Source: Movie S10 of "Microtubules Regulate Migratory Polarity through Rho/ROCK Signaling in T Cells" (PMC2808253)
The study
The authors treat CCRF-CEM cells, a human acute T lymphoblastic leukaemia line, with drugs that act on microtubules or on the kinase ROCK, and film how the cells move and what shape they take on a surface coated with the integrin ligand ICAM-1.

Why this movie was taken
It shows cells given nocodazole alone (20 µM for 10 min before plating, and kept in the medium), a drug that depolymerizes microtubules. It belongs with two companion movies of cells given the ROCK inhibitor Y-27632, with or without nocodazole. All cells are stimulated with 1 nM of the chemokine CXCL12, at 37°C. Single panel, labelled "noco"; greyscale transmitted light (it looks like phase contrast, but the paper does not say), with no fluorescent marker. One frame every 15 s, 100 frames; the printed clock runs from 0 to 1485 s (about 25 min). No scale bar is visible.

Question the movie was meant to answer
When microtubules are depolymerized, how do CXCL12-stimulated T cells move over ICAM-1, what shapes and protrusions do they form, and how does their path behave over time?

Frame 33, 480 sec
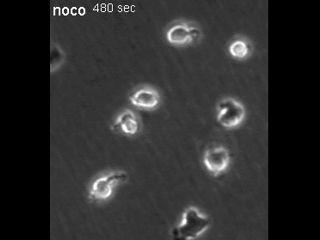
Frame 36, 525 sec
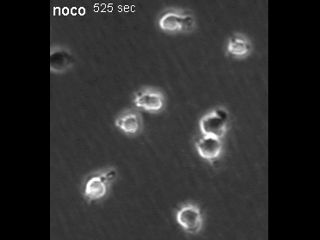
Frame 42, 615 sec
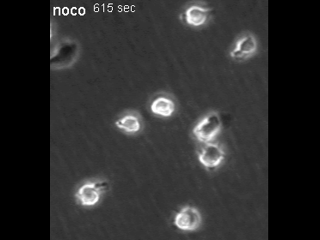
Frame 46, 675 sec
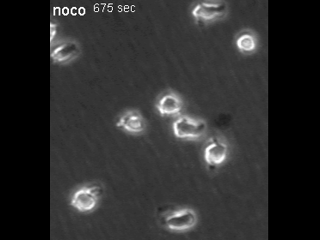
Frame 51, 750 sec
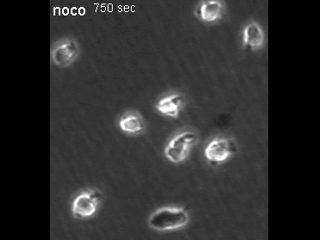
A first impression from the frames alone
One compact dark knob appears to survive about 15 minutes of changing fronts and reversals. Seen: a small dark knob lies under this cell in nearly every sampled frame from about 465 to 1440 s, including 525, 675, 750, 855, 930, 1035, 1140, 1305 and 1425 s; it is unclear around 1185-1230 s. During this time the body balls up, stretches, turns and backs toward it. An earlier dark knob on the same cell's outer flank (0-180 s) might be a precursor, but continuity is not shown. Inference: the rear, or a body attached to it, may be a stable structure while the front is unstable, so microtubule loss would affect front selection more than rear identity. It could bias reversals through a remaining adhesion. It could also be an attached cell fragment, a midbody remnant or debris.

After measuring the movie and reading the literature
A lasting side knob on a nocodazole-treated cell
In one T cell given a drug that breaks down microtubules, a small knob stays at one place on the cell for at least about 8 minutes, and with gaps for about 16, while the rest of the cell keeps changing shape and direction.

A migrating T cell normally has a broad front and a knob-like rear, the uropod. The source paper says that after nocodazole most cells form only transient uropod-like protrusions, although uropod proteins still gather in one patch. The first reader noticed one cell whose dark knob seemed to outlast many fronts.

Two tests the larger claim needs could not be run: no uropod marker and no tubulin image exist for this movie. Two others came out against it. In frames 34-97 the cell does not move away from the knob more than time-shifted data do, and its general motion does not follow the knob axis.

The knob itself is real in this one cell of about eight. It travels with the cell. An unseeded detector follows it without a break for 35 frames (45-79, nearly 9 min); automatic centres give 31. Over frames 34-97 a strict contrast test fails in 16 of 64 frames, in clusters, so 16 min is continuity of place with gaps. The cell is not unusual by this measure: 3 of 8 other tracks score longer runs, one a second cell with a lasting dark extension, others a two-lobed cell and possibly a halo gap.

Among three other nocodazole movies, one repeats it. A Movie S9 cell has a rear knob with retraction fibres in most sampled frames before the ROCK inhibitor, though not in every frame as one body. Movie S3 knobs last 4.5 min at most among those sampled, and those in S8 turn over.

The best reading is a small uropod-like pole. The paper's Fig. S1 shows a round CD44-rich knob on a fixed nocodazole cell beside a CD44-free bleb, and Fig. 6D shows the S9 knob, unmarked, before the inhibitor. An attached fragment or repeated blebbing at one site is not excluded.

Five of six reversals turn toward the knob, against 2.9 expected (p = 0.08 by count; no time shift reaches the mean cosine), but jitter lowers this to 0.74, and recoil after stretching would do the same. The cause is untested.

A strong rear under nocodazole is already reported in neutrophil-like cells (PMC8595366). What is left as new is a live lifetime for one small knob in one T cell. The deciding experiment is live CD44 or ICAM-3 with a tubulin marker, measuring knob lifetimes in many cells.

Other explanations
1. Attached fragment, midbody remnant or debris bead (about 18%). For: compact, round, dark, similar size for 35 frames. Against: it flattens to a crescent and fades (frames 41-45, 80-84). Not excluded; needs a marker.
2. Blebs reforming at one favoured site (about 15%). For: the failing clusters, and the paper's sequential blebs in one region. Against: the gap-free run of frames 45-79 at 15 s intervals; clear blebs on this and neighbouring cells last about 1-5 frames.
3. Optical artefact or dirt on the dish (under 3%). Against: it moves with the cell. Halo gaps may explain long runs on other cells, not this one.
4. Incomplete drug action, leaving a normal uropod (rest, and not exclusive of the main reading). For: no tubulin image. Against: this cell still blebs and rounds up.

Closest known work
PMC2808253 (source, opened): same cells and drug; small uropod-like protrusions with clustered CD44, ICAM-3 and phospho-ERM in fixed cells, called transient. Left as new: a live example lasting at least 8 min.
PMC8595366 (opened, passages): in HL60 neutrophil-like cells in channels, nocodazole raised the share of cells that do not respond to stimulation at the rear 1.6-fold, attributed to RhoA/myosin II. So a strong rear under nocodazole is already known in another leukocyte-like cell. Differs: channels, optogenetic stimulation, no small knob or lifetime; authors also say microtubules or RhoA may hold memory of polarity.
PMC3619129 (not opened; abstract opening): ERM and flotillins in T cell uropod formation.
PMC4328143 (not opened; abstract opening): stable-bleb polarity in zebrafish progenitors.

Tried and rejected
First centroid tracker jumped cells at frame 28; replaced by hand centres, then checked with independent automatic tracks. Steering of all motion along the knob axis: not supported. Motion away from the knob, as expected of a rear: not supported in frames 34-97. Firm anchoring of the knob: path 153 vs 219 px for the body, but equal one-frame rms steps (ratio 1.03), so not claimed. Distinctiveness of this cell by dark-spot lifetime: not supported, 3 of the 8 other tracks run longer. With a two-frame gap the linker drifts to other spots on this cell (end angles 0 and 145 degrees), so those runs were not used.

